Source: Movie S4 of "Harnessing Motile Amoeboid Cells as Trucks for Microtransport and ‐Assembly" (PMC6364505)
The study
The authors mix motile cells of the social amoeba Dictyostelium discoideum with small particles of various materials and sizes, and film what happens to cells and particles when cells move randomly, when they are starved, or when they are exposed to the chemoattractant cAMP.

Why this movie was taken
It is the experiment with starved cells and no imposed cAMP source. Wild-type AX2 cells were starved in shaken phosphate buffer for about 6 h, mixed with polystyrene beads (20 µm in diameter in the matching figure), and left about 30 min to settle on glass in a Petri dish. No fluorescent marker is described; the image is greyscale, single panel. Olympus IX71, stated 4x magnification, one image every 30 s; the file's 179 frames span 00:00 to 05:56 (hh:mm), about 2 min per frame. Scale bar 500 µm.

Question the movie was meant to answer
How are starved cells and beads distributed over the surface, and does this change over several hours?

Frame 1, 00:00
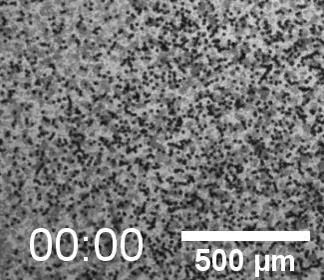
The system is a lawn of starved Dictyostelium amoebae sharing a glass surface with passive polystyrene beads. About 6 h without food is known to switch these cells from solitary feeding to development: they express cAMP receptors, adenylyl cyclase, secreted phosphodiesterase and cell-cell adhesion proteins. A cell that senses cAMP crawls toward it and releases its own, so pulses are relayed as waves and, in ordinary cultures, cells join into head-to-tail streams that converge into mounds. The beads make no signal and cannot crawl, so any lasting redistribution beyond drift would have to come from cells adhering to them, pushing them or dragging them. With no cAMP supplied, any directional cue must come from the cells themselves.

At this moment the population is still dispersed. The dark dots, close to 20 µm across, are most likely the beads; they lie singly, in short chains and in small clusters over the whole surface, somewhat more densely in some regions, with no streams, mounds or large cleared territories. The amoebae are probably the fainter grey mottling between them, though individual cells are barely resolved at this magnification. The small bead groups could reflect chance settling or early sticking to cells; one frame cannot separate these, nor show whether cAMP signalling has begun.

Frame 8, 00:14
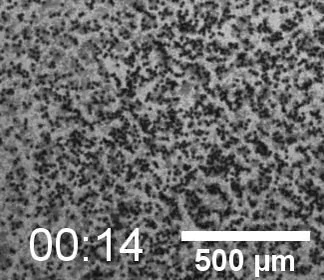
The starved cells are probably already drawing together and carrying beads with them. Within 14 minutes the fairly even scatter has coarsened: beads now sit in many clumps of several to a few dozen, separated by paler bead-poor gaps and short lanes. The regrouping is under way by 00:04 and clearer by 00:08, with clumps forming all over the field rather than at one centre. A uniform drift would not produce that. In the study's companion movie of 10 µm beads without cells, the beads stay within about 2 µm for 90 minutes, so drift, convection or bead stickiness alone is an unlikely cause here. Beads still settling could add to the rapid shifts of the first few minutes.

Crawling at roughly 10 µm/min, as known for chemotaxing Dictyostelium, would allow just over 100 µm of travel, enough for this local gathering. Cells probably adhere to beads and haul them while converging on neighbours. By 00:10 a finely streaked, bead-poor patch bordered by dense bead clumps has appeared beside the lower bead-rich region, and it persists; the streaks may be elongated cells aligned in an early stream. cAMP relay is a plausible cause, but no wave is visible, and adhesion after random encounters could also build such clumps.

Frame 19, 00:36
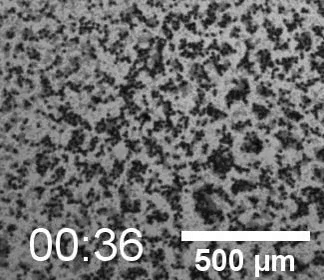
The starved cells keep gathering locally, and the bead clumps are tightening as they grow. Loose chains and arcs have drawn in to compact clusters, many 50–100 µm wide, while the lanes between them widen. Some gaps have also lost their fine mottling, suggesting that cells as well as beads have left them. Coarsening is gradual and lags on the sparser side of the field.

The ring of beads around the streaked patch is the clearest case: it shrinks from roughly 180 µm to about 140–165 µm across and closes over a grey core. I earlier suggested an early stream there; a compacting local aggregate, with cells inside and beads held mostly around them, now fits better. Cells probably stick to beads and to one another, so their crawling and pulling hauls the beads inward. The ring closes at only about 1 µm/min or less, far slower than free crawling, as expected if many loaded cells pull against one another. Bead-to-bead sticking could hold clumps together but would not readily close a ring. Neither waves nor long streams appear, so a cAMP cue remains unproven.

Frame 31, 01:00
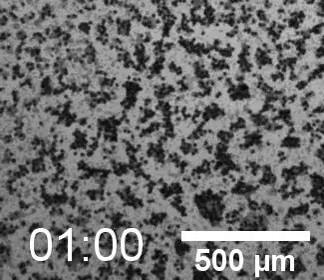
The starved cells are still gathering beads into local clusters rather than toward a common centre. Over these 24 minutes loose networks condense into separate, denser clumps, and the paler lanes between them widen. The sparser side of the field, which lagged earlier, now shows the same change. Some bead chains lengthen, bend and then draw into thicker clumps within minutes. Brownian motion would move a 20 µm bead by only about half its diameter over this interval, so cell traction is the likelier driver, although convection could still contribute.

The former ring contracts further, to about 120 µm, and its grey core darkens and fills. Cells probably keep pulling through their contacts with beads and one another, drawing beads over or into the aggregate. Beside it, a blurred grey patch dotted with beads appears by about 00:48 and persists, perhaps another mass of cells forming. Without visible waves or long streams, short-range cAMP attraction and adhesion after chance contact both remain possible.

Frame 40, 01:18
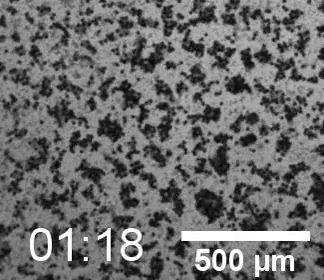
The starved cells now seem to be remodelling their clusters as much as enlarging them, pulling some bead chains into compact masses while other links give way. A long column of beads thickens into a dense lower clump as its upper part thins and nearly separates. Nearby, a ragged group tightens into a smooth oval about 65 µm long, and the diagonal chain beside another clump retracts or breaks. This looks like a tug-of-war in which cells probably adhere to beads and pull them toward competing centres; bead stickiness alone would not readily both break links and round up clumps.

Bead loops also form and change: one around a small gap is clear by 01:06 but has opened and rearranged by 01:18, so a loop need not mark a lasting aggregate. The older ring-derived aggregate instead holds its place and size, suggesting stable adhesion. Fine speckling in the gaps is thinner than in the first half hour but no longer declining, and its pattern changes within minutes, so many motile cells probably remain outside clusters. No wave or long stream appears.

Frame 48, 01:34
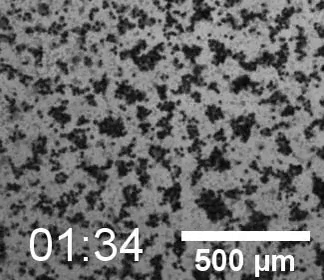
The starved cells now appear to be fusing neighbouring clusters, so growth increasingly comes from merging whole clumps rather than collecting loose beads. The smooth oval and the bead group beside it, with centres roughly 80 µm apart, are bridged by a curved chain by 01:24. The gap between them then fills, leaving one irregular mass about 100 µm across by 01:34. The oval was therefore a temporary stage. Closing that gap in about 10 minutes takes several µm/min, which cells crawling while attached to beads could plausibly achieve.

Links still fail as well as form: the dark clump nearby extends a bead chain toward its neighbour around 01:24–01:28, but the connection is largely gone by 01:34. Three other clumps join into a bent band about 200 µm long that has not yet rounded up, perhaps because its cells pull in competing directions. The ring-derived aggregate stays put but becomes more elongated. Neighbour-to-neighbour merging fits adhesion and traction; local cAMP attraction remains possible, but no wave or long stream appears.

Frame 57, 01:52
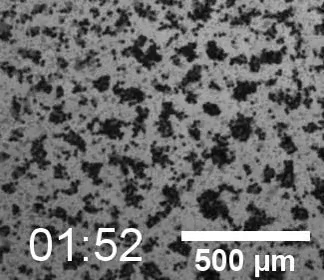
The starved cells are now mostly tightening clumps from within, and where neighbours compete for a bridge, some clumps separate instead of fusing. One ragged group smooths into a dense, isolated oval about 70 µm long by 01:46 and keeps that form. A nearby clump stretches a bead-lined arm around 01:44–01:48, then draws it in to become a rounder mass about 90 µm across. Cells probably pull on beads and on one another, so cohesion and traction round up the clump much as tension rounds a cell aggregate.

The bent band of three clumps does not round up: by 01:52 it has thinned into separate pieces, the largest now a compact block, as expected if pulling toward rival centres overcame its weaker links. The ring-derived aggregate becomes rounder by 01:46, then carries a hooked bead arm by 01:52, so its attachments are still being rebuilt. Fine speckling persists between clumps, probably unrecruited cells. No wave or long stream appears, leaving the role of cAMP open.

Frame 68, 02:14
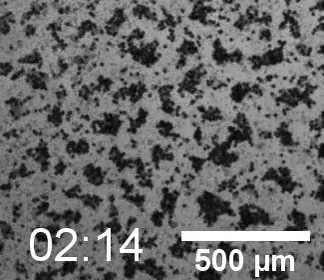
The starved cells keep rebuilding their clusters, and even compact clumps prove reversible. The dense oval loses its smooth outline by 02:00 and by 02:14 has opened into a ragged group about 100 µm wide. My comparison with a tension-rounded aggregate was therefore too strong: passive cohesion would not readily loosen a rounded clump, whereas cells pulling beads outward as well as inward could.

Elsewhere consolidation continues. The ring-derived aggregate loses its hooked arm between 01:56 and 02:04, leaving a compact mass about 130 µm across, and the bead group beside it becomes denser. The round clump nearby elongates by 02:00 and is joined to the one below it by 02:14, as expected if cells pull along shared bead contacts.

This looks like gradual coarsening through repeated attachment and release, without one dominant centre. Visible waves and long streams remain absent, so these clumps do not yet resemble ordinary cAMP-driven aggregation, although weak local signalling remains possible.

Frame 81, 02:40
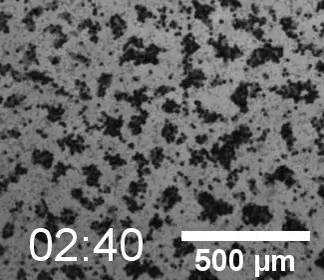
The starved cells are now mostly exchanging material between clumps, with little net coarsening: clump size and spacing look much as they did 26 minutes ago, and many single beads remain between them. Attachment and release seem nearly balanced, perhaps because a larger clump holds more cells pulling in conflicting directions.

The two clumps joined at 02:14 remain fused into a diagonal mass about 200 µm long. Its upper part frays around 02:36, then fills in again by 02:40, so the join is still being worked. A smaller elongated clump loosens around a pale centre by 02:28, then closes up and largely separates from its satellite by 02:40. Cells crawling within or beneath these clumps could probably spread beads and then regather them.

The ring-derived aggregate holds its place, and its neighbour rounds into a compact mass about 120 µm across. These two suggest that some clumps are more stable than others. Still no wave, long stream or dominant centre appears, so local adhesion and traction remain sufficient to explain the pattern.

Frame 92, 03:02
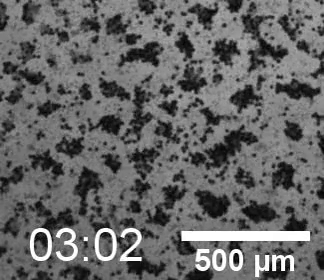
The starved cells are still making and breaking links between clumps, with neither full dispersal nor a common centre. One episode shows the cycle. Two neighbouring clumps join by 02:52 into a bead loop around a pale gap about 60 µm wide. The loop's far side then gives way, and by 03:02 much of its material has gathered into a denser mass trailing a bead tail. Cells probably pull along the bead chains until the weakest contacts fail, then the freed arms are drawn in. Close by, two clumps merge into a column that reaches the group above by 02:54–02:58, but it has broken into pieces by 03:02.

Elsewhere, a perforated clump closes into a dense bar about 170 µm long, while another becomes tied to its neighbour by a branching bridge. The ring-derived aggregate keeps its place and smooths into an oval; its neighbour flattens and lengthens, so even the stable clumps keep changing shape. No wave or long stream appears, and short-range traction and adhesion remain sufficient.

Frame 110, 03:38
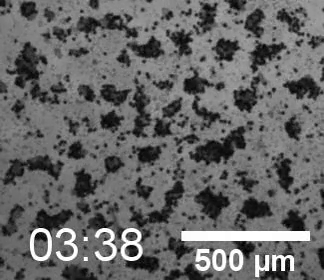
The starved cells have tipped back toward net consolidation: over these 36 minutes many ragged groups become denser, and the spaces between them open up, so my earlier picture of near-balance probably described only a slow phase. The fine, shifting speckling in the gaps, steady since about 01:00, now begins to thin on the sparser side, falling by roughly a quarter, so single cells there are probably joining clumps again. On that side, two neighbouring clumps close their gap by about 03:32 into one mass roughly 170 µm long. The long diagonal mass also takes in its small satellite, after repeated bridging between 03:14 and 03:26.

Consolidation still involves breakage. A branched column holds until about 03:26, then parts by 03:32, and its ends draw into two compact clumps, as expected if cells pull in both directions until a bead contact fails. The ring-derived aggregate stays put but loses its oval outline and grows lobes.

Several clumps now show smooth grey interiors edged with darker beads, probably packed cells, although defocused beads could look similar. Still no wave or long stream appears.

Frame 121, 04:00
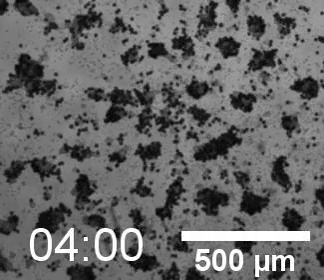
The starved cells are being drawn out of the gaps, and some clumps now push out nearly bead-free cell masses. Between 03:38 and 04:00 the fine speckling between clumps thins by about a fifth, with the sparser side the emptiest, so cells left between clumps are probably being recruited. On that side, one clump shows a smooth grey lobe by 03:46–03:50 and by 04:00 is a grey body with beads mainly at one end; another has extended a grey tongue roughly 85 µm long with a knot of beads at its tip. Such lobes are more probably packed, adhering cells than defocused beads, and the knot suggests that they can carry beads as they extend.

Consolidation is not field-wide. The long diagonal mass draws its two lobes into one dense bar about 200 µm long by 03:46 and keeps that form, and a large clump on the sparser side joins its satellites by 04:00. Near the centre, however, two compact clumps loosen into a web of single beads and short chains from about 03:48, while their neighbours come into contact. A wide clump above also splits in two by 03:56. Cells probably shift their grip among competing neighbours, and clumps loosen where outward pull wins. The ring-derived aggregate holds its place. No wave or long stream appears.

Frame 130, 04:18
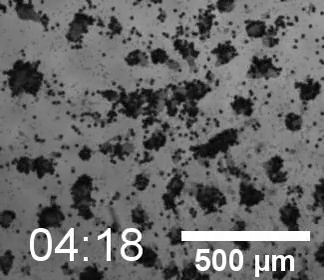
The starved cells keep separating from part of their bead load while the gaps between clumps empty. Smooth grey tongues, nearly free of beads, now emerge from clumps in the denser regions too. One, a short stub at 04:00, lengthens to roughly 75 µm by 04:12, then shortens and thickens into an oval lobe at its clump's edge by 04:18; a neighbouring clump puts out another from about 04:08. Defocused beads would not readily extend and retract like this, so the grey material is more probably packed, mutually adhering cells, strengthening my reading of 03:38 and 04:00. Meanwhile the fine speckling between clumps drops by about a third, so most of the remaining loose cells are probably joining these masses. Several tongues point a similar way, perhaps following a shared cue, though gentle flow could also align them.

The loosened central web is regathered: its neighbours on both sides join it, and its pale gap closes between 04:12 and 04:18, leaving an irregular band over 350 µm long. On the sparser side, the large clump draws in its satellites to form a compact mass about 140 µm across by 04:16. The dense bar persists. No wave or long stream appears.

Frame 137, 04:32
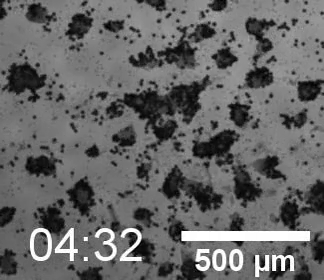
The starved cells now seem to use their bead-poor grey tongues as links between clumps, so last time's apparent separation from beads was at least partly temporary. Between two lower clumps, a grey bridge is visible by 04:20; it persists as the clumps shift and rearrange, and beads line much of it by 04:32. This order suggests that mutually adhering cells make the contact first, then haul beads along it. In the upper group, the clumps with tongues join into a band by 04:28, then partly separate by 04:32 into a ragged piece and a denser clump with a grey edge.

Another clump fans out a grey lobe by 04:28, roughly opposite to the earlier tongues, which weakens the idea of one shared flow or cue. The central band sheds its loose tail, thickens and touches the clump below, while a small round clump opens into scattered bead groups. No wave or long stream appears.

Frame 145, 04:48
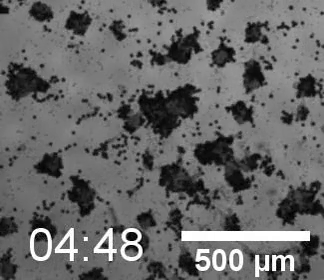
The starved cells are fusing clumps again, with bead-poor grey lobes apparently leading. The fan-shaped lobe reaches the neighbouring clump by about 04:38; grey material then spans the gap to the dense bar by 04:42, linking all three by 04:48. In the upper group, the ragged piece extends a tongue that touches the denser clump by 04:46, leaving several beads behind. The pair joined by a grey bridge has also drawn into one mass, supporting the contact-first sequence.

A small clump moves about 50 µm, grey side leading, to the edge of the central mass, at roughly 3 µm/min. Its cells probably crawl as an adhering group and pull beads behind them. The lobes point toward different neighbours, which fits local attraction better than a shared flow, though chance extension remains possible.

The central band absorbs the clump below by 04:40 and shortens to about 240 µm. A small nearby clump loosens into scattered beads, so release continues. No wave or long stream appears.

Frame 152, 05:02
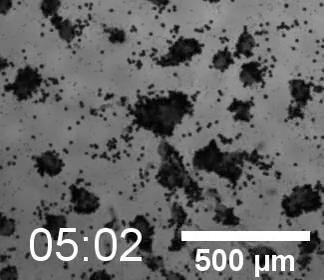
The starved cells are condensing most clumps while grey-edged groups keep closing gaps between neighbours. The small clump at the edge of the central mass is now absorbed, leaving one compact body about 230 µm wide. Below it, another small clump moves about 60–70 µm toward the central mass, mostly after 04:52, at roughly 6 µm/min. By 04:58 its grey lobe points at that mass and almost touches it, while the lower clump closes up behind and joins it by 05:00. Adherent cells crawling as a group, with beads behind, would give this order. The three-clump chain also shortens as its grey bridge thickens and fills with darker material, while the ragged upper group tightens into an oval.

On the other flank of the central mass, a thin grey strand 100–130 µm long, with beads at its far end, points toward the mass by 04:58. It is probably a file of cells, the nearest thing to a stream so far, though short and single.

Some beads are not retained: the large clump on the sparser side becomes compact but leaves beads scattered beside it. A nearby field of loose beads hardly condenses, which suggests that bead stickiness alone is a weak driver and that adhering cells probably supply the traction. Local attraction could guide these joins, but still no wave or long stream appears.

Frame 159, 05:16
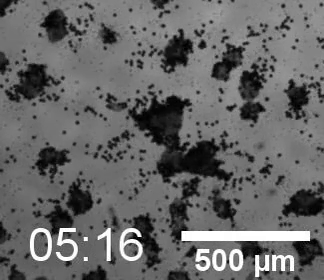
The starved cells are joining neighbouring clumps, again with grey, probably cell-rich faces leading. The grey knob on the clump below the central mass reaches that mass by about 05:06, and beads fill the neck as it thickens. The clump meanwhile rounds up and parts from its bead tail. By 05:12 it touches the dense clump beside it, and by 05:16 all three form one body nearly 400 µm across. The thin grey strand on the other flank shortens to a thicker body about 75 µm long edged with beads, as if its cells were bunching up rather than feeding a stream.

The clearest case lies in the upper group. One clump develops a smooth grey front by 05:06 and advances about 40 µm, trailing beads behind it, while the small clump ahead shifts a similar distance; they touch by 05:16. Such mutual approach fits local attraction better than shared flow, though it could still be chance. The polarity suggests that cells crawl collectively at the front and tow beads, losing poorly held ones.

Release continues: one compact clump to the left becomes ragged. No wave or long stream appears.

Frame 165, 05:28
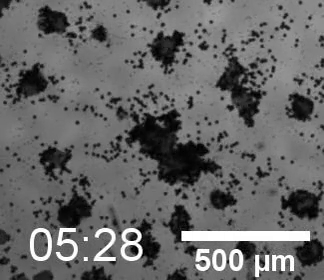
The starved cells are completing the joins begun earlier, and the moving masses are losing beads at their rear. The upper lobe of the central body pulls down onto the lower one: their neck thickens until the boundary blurs, and the trailing edge advances about 60 µm, shortening the whole from about 440 µm at 05:20 to roughly 390 µm. Beads are left strewn behind it, clearly from 05:22. Cells probably haul what they hold firmly, while weakly attached beads at the back slip free. The lower lobe also takes in a bead arm beneath it by 05:22, separating from the clump further down.

In the upper group, the touching pair fuses by about 05:22, and the neighbour beside it joins by 05:26, giving a diagonal body nearly 280 µm long with loose beads behind. Two clumps at lower left merge as well, while an isolated ragged one rounds to about 90 µm, so tightening does not require a partner. No wave or long stream appears; local attraction remains unproven.

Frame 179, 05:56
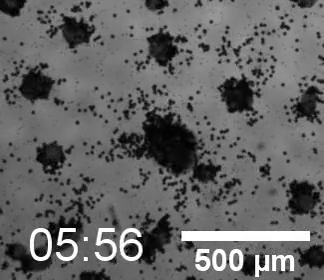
The starved cells end the movie in separate, compact aggregates, still absorbing neighbours while shedding part of their bead load. The upper diagonal body contracts to about 130 µm across by 05:42, leaving a trail of loose beads. The central body pulls away from an arc of its beads around 05:38, regains contact by 05:42, and rounds into an oval about 250 µm long, while its left flank loosens into single beads. Cohesion among cells probably now exceeds their grip on many beads.

Below it, a small clump moves about 120 µm, grey face leading, and touches the central body by 05:46. At roughly 4 µm/min, this fits collective crawling, and local attraction is plausible. The upper-left pair also fuses.

Over six hours, the scattered beads have become clumps a few hundred micrometres apart, with many beads left between them. Cell traction and adhesion explain this best. Without visible waves or long streams, a cAMP role remains unproven.

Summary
Starved *Dictyostelium* amoebae act as the motors here and the polystyrene beads as their passive load. Cells probably adhere to beads and to one another, so their crawling hauls both into shared clumps. From a scattered start at 00:00, local clumping is evident by 00:14, and by 01:34 many separate clumps, mostly 50–100 µm wide, cover the field. Until about 04:00 they coarsen unevenly, most slowly between about 01:50 and 03:00: neighbours fuse, bridges snap, and even compact clumps reopen, as expected if cells pull toward competing centres.

A second phase begins between about 03:20 and 03:45. The fine speckling between clumps, steady for two hours, thins to about a third of its coverage by 05:02, so the remaining loose cells are probably recruited. Meanwhile bead-poor grey tongues, probably packed cells, extend from clumps. Grey-faced clumps then move at roughly 3–6 µm/min and fuse with neighbours. Between 05:16 and 05:56 the aggregates round up and leave beads behind, probably because cell-cell cohesion exceeds the grip on many beads. The movie ends with fewer, compact aggregates, many 100–140 µm across and one about 250 µm long, surrounded by loose beads. No waves or long streams are visible, so a role for self-made cAMP remains plausible but unproven.

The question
The movie answers this partly. For beads the answer is clear: the dispersed scatter at 00:00 becomes many small clumps by 01:34, larger ones by 03:02, and fewer, widely spaced aggregates by 04:48 and 05:56, most 260–290 µm from their nearest neighbour. Not all beads are kept: single or paired bead-sized dots rise by about 70% between 04:48 and 05:56, and some are visibly left by moving clumps.

For cells the answer is inferred. They are unlabelled and barely resolved; grey cores and lobes suggest that they gather with the beads. Mottling covers about a quarter of the gap area at 00:14, a fifth from 01:00 to 03:20, and 6% by 05:02, suggesting two bouts of recruitment. The movie contains no cell-free or unstarved control. In the study's companion movies, 10 µm beads without cells hardly move in 90 minutes, and unstarved cells carry single beads without building clumps. Cells are therefore the likely movers, but those movies differ in bead size or cell density, so the need for starvation is not proven.

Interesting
1. Late bead shedding (05:16–05:56) could mean that cells sort from beads as developmental cell-cell adhesion strengthens. Grip on surfaces also weakens: cell-substratum adhesion falls at least tenfold in the first 6 h of development, depending on the cAMP receptor CAR1 (PMC4172474). Whether the grip on beads follows is a guess. Labelled cells, adhesion mutants (*csaA*, *tgrB1/tgrC1*) and beads of different stickiness would test it.

2. Moving clumps look polarised, with a grey face leading and beads trailing (04:48–05:46). This could be collective migration toward neighbours. I am moderately confident of the polarity and less so of attraction. Fluorescent cells, leading-edge actin reporters and tracking clump headings against neighbour positions would test it.

3. Clumps coarsen by fusion and reversible loosening, with only one short, stream-like strand (about 04:58). The second recruitment falls about 10–11.5 h after starvation, close to mound formation at about 10 h on agar (PMC6592521), so it may mark a developmental step. Beads may obstruct streaming, or adhesion and traction may suffice. Local motion shows no clear rhythm near the 6 min period known for cAMP waves (PMC10865387), but 2-minute sampling makes this weak evidence. A cAMP reporter such as Flamindo2, cells lacking adenylyl cyclase A (*acaA*), and varied bead density would separate these.

